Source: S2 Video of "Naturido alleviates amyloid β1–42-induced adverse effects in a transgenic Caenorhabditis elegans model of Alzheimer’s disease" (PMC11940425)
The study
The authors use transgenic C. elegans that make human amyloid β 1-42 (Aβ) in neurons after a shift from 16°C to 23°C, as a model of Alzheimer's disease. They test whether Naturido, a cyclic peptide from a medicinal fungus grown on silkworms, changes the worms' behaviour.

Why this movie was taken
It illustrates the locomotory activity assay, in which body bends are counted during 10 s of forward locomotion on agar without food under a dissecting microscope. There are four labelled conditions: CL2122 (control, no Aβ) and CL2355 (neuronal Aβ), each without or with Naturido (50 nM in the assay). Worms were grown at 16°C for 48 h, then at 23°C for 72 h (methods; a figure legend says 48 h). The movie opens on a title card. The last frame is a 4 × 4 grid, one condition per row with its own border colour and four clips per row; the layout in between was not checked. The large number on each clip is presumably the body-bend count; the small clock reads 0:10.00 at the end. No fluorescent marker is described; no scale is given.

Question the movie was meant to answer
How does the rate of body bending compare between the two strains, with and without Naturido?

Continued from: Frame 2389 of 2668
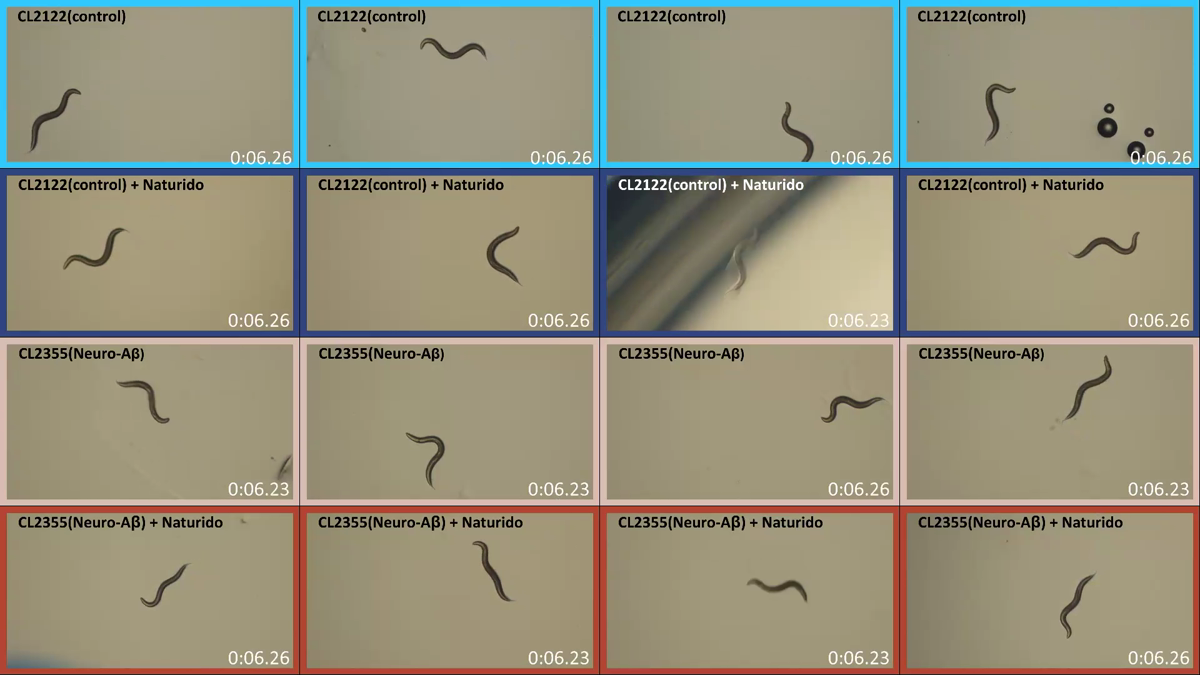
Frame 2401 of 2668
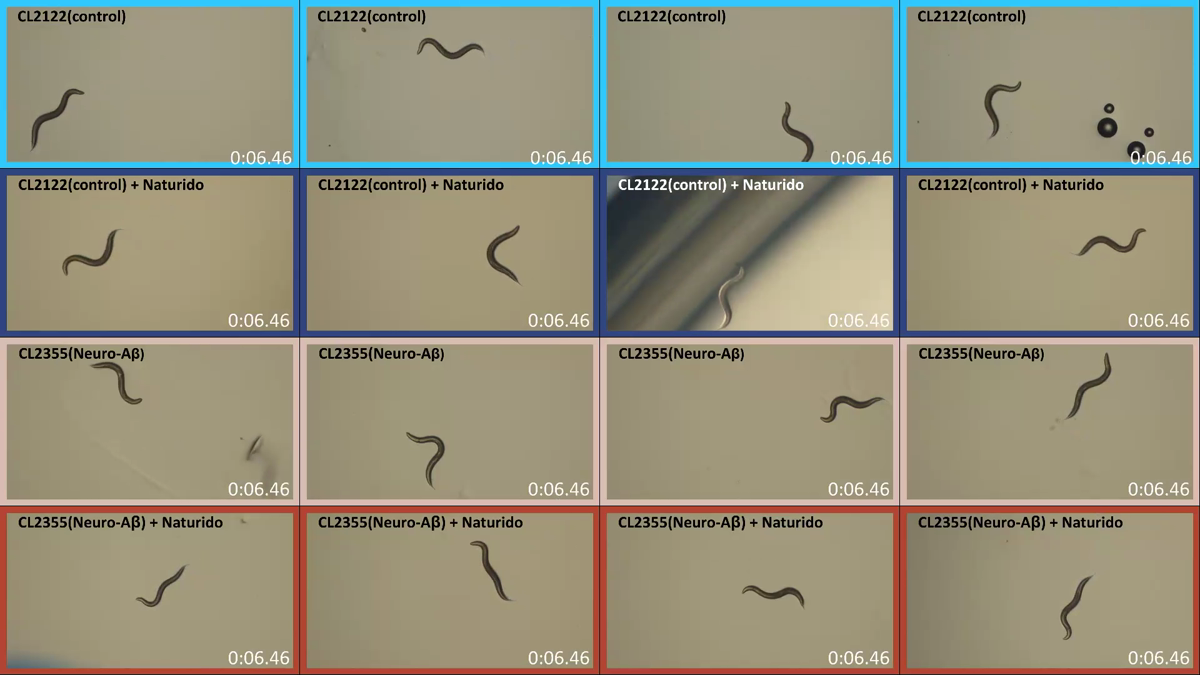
The motor circuits had only about 0.2 s to act, less than a tenth of the roughly 2.4 s control cycle, so no worm visibly completes a bend. Most controls in both treatment groups slide forward by about 0.03 to 0.09 body length while keeping nearly the same curves. The treated Aβ worms that can be tracked gain about 0.03, and so does one untreated Aβ worm, at about 0.04. The hooked-head animal and one neighbour do not measurably move, consistent with weak drive, though this interval is too short to show it.

The two largest displacements are not locomotion. One untreated Aβ worm travels together with a mark on its agar, and the treated control travels with the plate edge, each keeping its shape as the plate is moved. The treated control also returns to focus with its S-bend intact, so its earlier blur was optical. The case for partial rescue is unchanged.

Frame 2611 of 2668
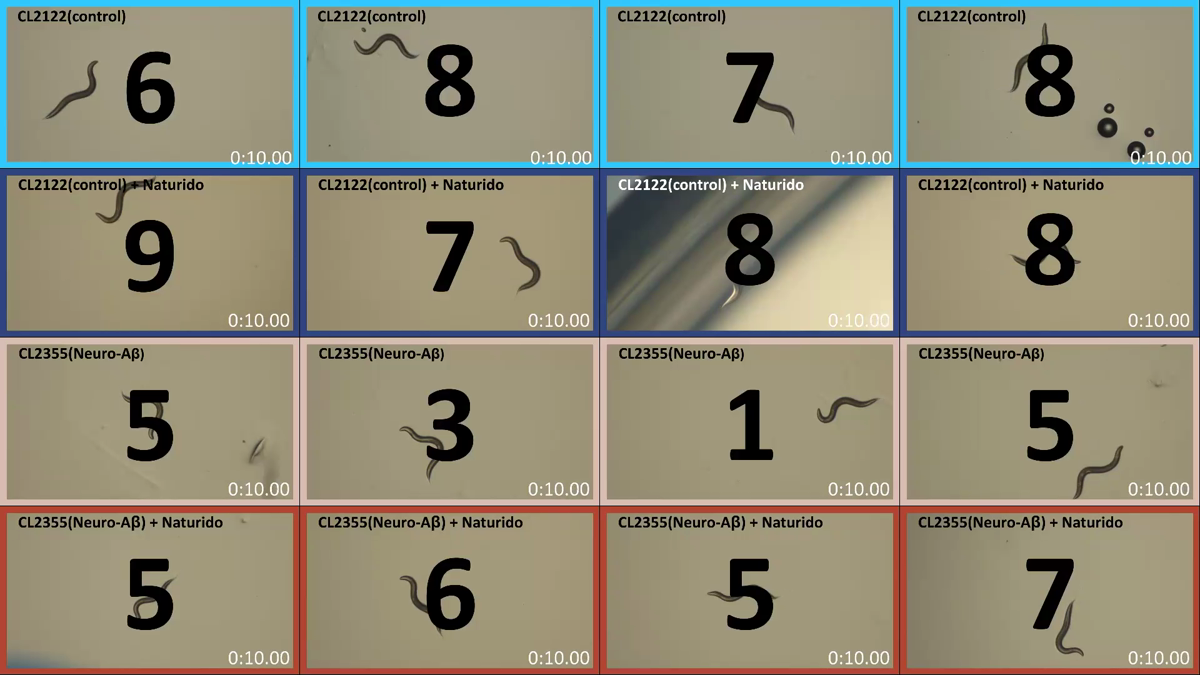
The final counts show that Aβ-producing worms bend at about half the control rate, and that Naturido goes with a partial recovery. Untreated controls score 6, 8, 7 and 8 (mean 7.25) and untreated Aβ worms 5, 3, 1 and 5 (3.5), with no overlap. Treated Aβ worms score 5, 6, 5 and 7 (5.75), closing about 60% of that gap, while treated controls score 9, 7, 8 and 8 (8.0).

The gain is larger with Aβ (2.25 bends) than without (0.75), which favours easing of an Aβ-related deficit, though a small general stimulation remains possible. The hooked-head worm scores only 1 and stays almost in place, while a neighbour scoring 3 also barely advances, so some head bends still fail to recruit the trunk. Naturido may preserve neurons or synapses, lower Aβ toxicity or raise arousal; counts cannot tell. The earlier Aβ worm's 2 is absent from its row, so that animal is separate evidence, but four worms per group only illustrate the effect.

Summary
*C. elegans* crawls when motor neurons alternate contraction of dorsal and ventral muscle and pass each bend from head to tail. Counting bends therefore samples the whole chain from neurons to muscle. In the opening clips, the untreated control scored 7 in 10 s and the Naturido-treated control 8, with steady half-cycles of about 1.5 and 1.25 s. Neck bends reached mid-body in roughly 1.4 to 2 s and stayed nearly fixed on the agar, giving efficient thrust. The neuronal-Aβ worm scored 2, at about 2.2 and 5.4 s; its neck bend took 7 s to move from about one-seventh to just over a third of the way along the body, and from 7.16 to 10.00 s both head and trunk nearly stalled. The treated Aβ worm made four bends by 5.1 s, almost stopped from about 6.2 s, then resumed and finished with 5.

In the sixteen-worm grid, the controls that could be followed kept crawling, although one treated control slowed through a deep turn, whereas two untreated Aβ worms slid only about 0.25 and 0.33 body length in 10 s. Treated Aβ worms all advanced. Neuronal Aβ probably makes forward drive slow and unreliable without abolishing the motor pattern.

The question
Aβ-producing worms bend at about half the control rate, and Naturido goes with partial recovery. At 10.00 s in the grid (frame 2611), mean counts are 7.25 for control, 8.0 for control plus Naturido, 3.5 for Aβ and 5.75 for Aβ plus Naturido. The single clips, ending 7, 8, 2 and 5 (frames 565, 1051, 1573 and 2059), rank the same way.

The movie answers the question partly. The strain difference is clear: control and untreated Aβ counts do not overlap. The Naturido effect is suggestive, because treated Aβ counts overlap both groups. Few, possibly selected, worms cannot establish its size.

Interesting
1. Slow Aβ worms seem to slow along their whole length. In the single Aβ clip the head stayed on one side from about 3.9 s while trunk bends only drifted tailward, and the grid worm scoring 1 looked similar. The grid worm scoring 3 made small head swings that hardly reached the trunk, so head and trunk may sometimes uncouple. Because several parts of the forward circuit can generate rhythm on their own (PMC5780042), a shared loss of drive, for instance from AVB or to B-type neurons, is one possible cause. My confidence is low to moderate. Calcium imaging of AVB, B-type and head motor neurons during midline tracking would test it.

2. Aβ slowed the wave while curves stayed deep and slip stayed low, suggesting that muscle still contracts and the deficit lies upstream. I am moderately confident, although ill health or low arousal could contribute. Optogenetic activation of motor neurons versus muscle, plus aldicarb and levamisole assays, could locate it.

3. The treated Aβ worm bent at control rate for about 5 s, then paused beside scratched agar. Its speed had already begun to fall by about 3.4 s, before its head touched the scratch near 4.3 s, so Naturido might restore bending rate better than persistence; the scratch could still have deepened the pause. A second treated Aβ worm, on smooth agar in the grid, also almost halted at about 3 to 4 s and resumed, but so did a treated control during a turn. My confidence is low. Blinded tracking for several minutes on smooth agar, scoring bout length separately from bending rate, would distinguish these.

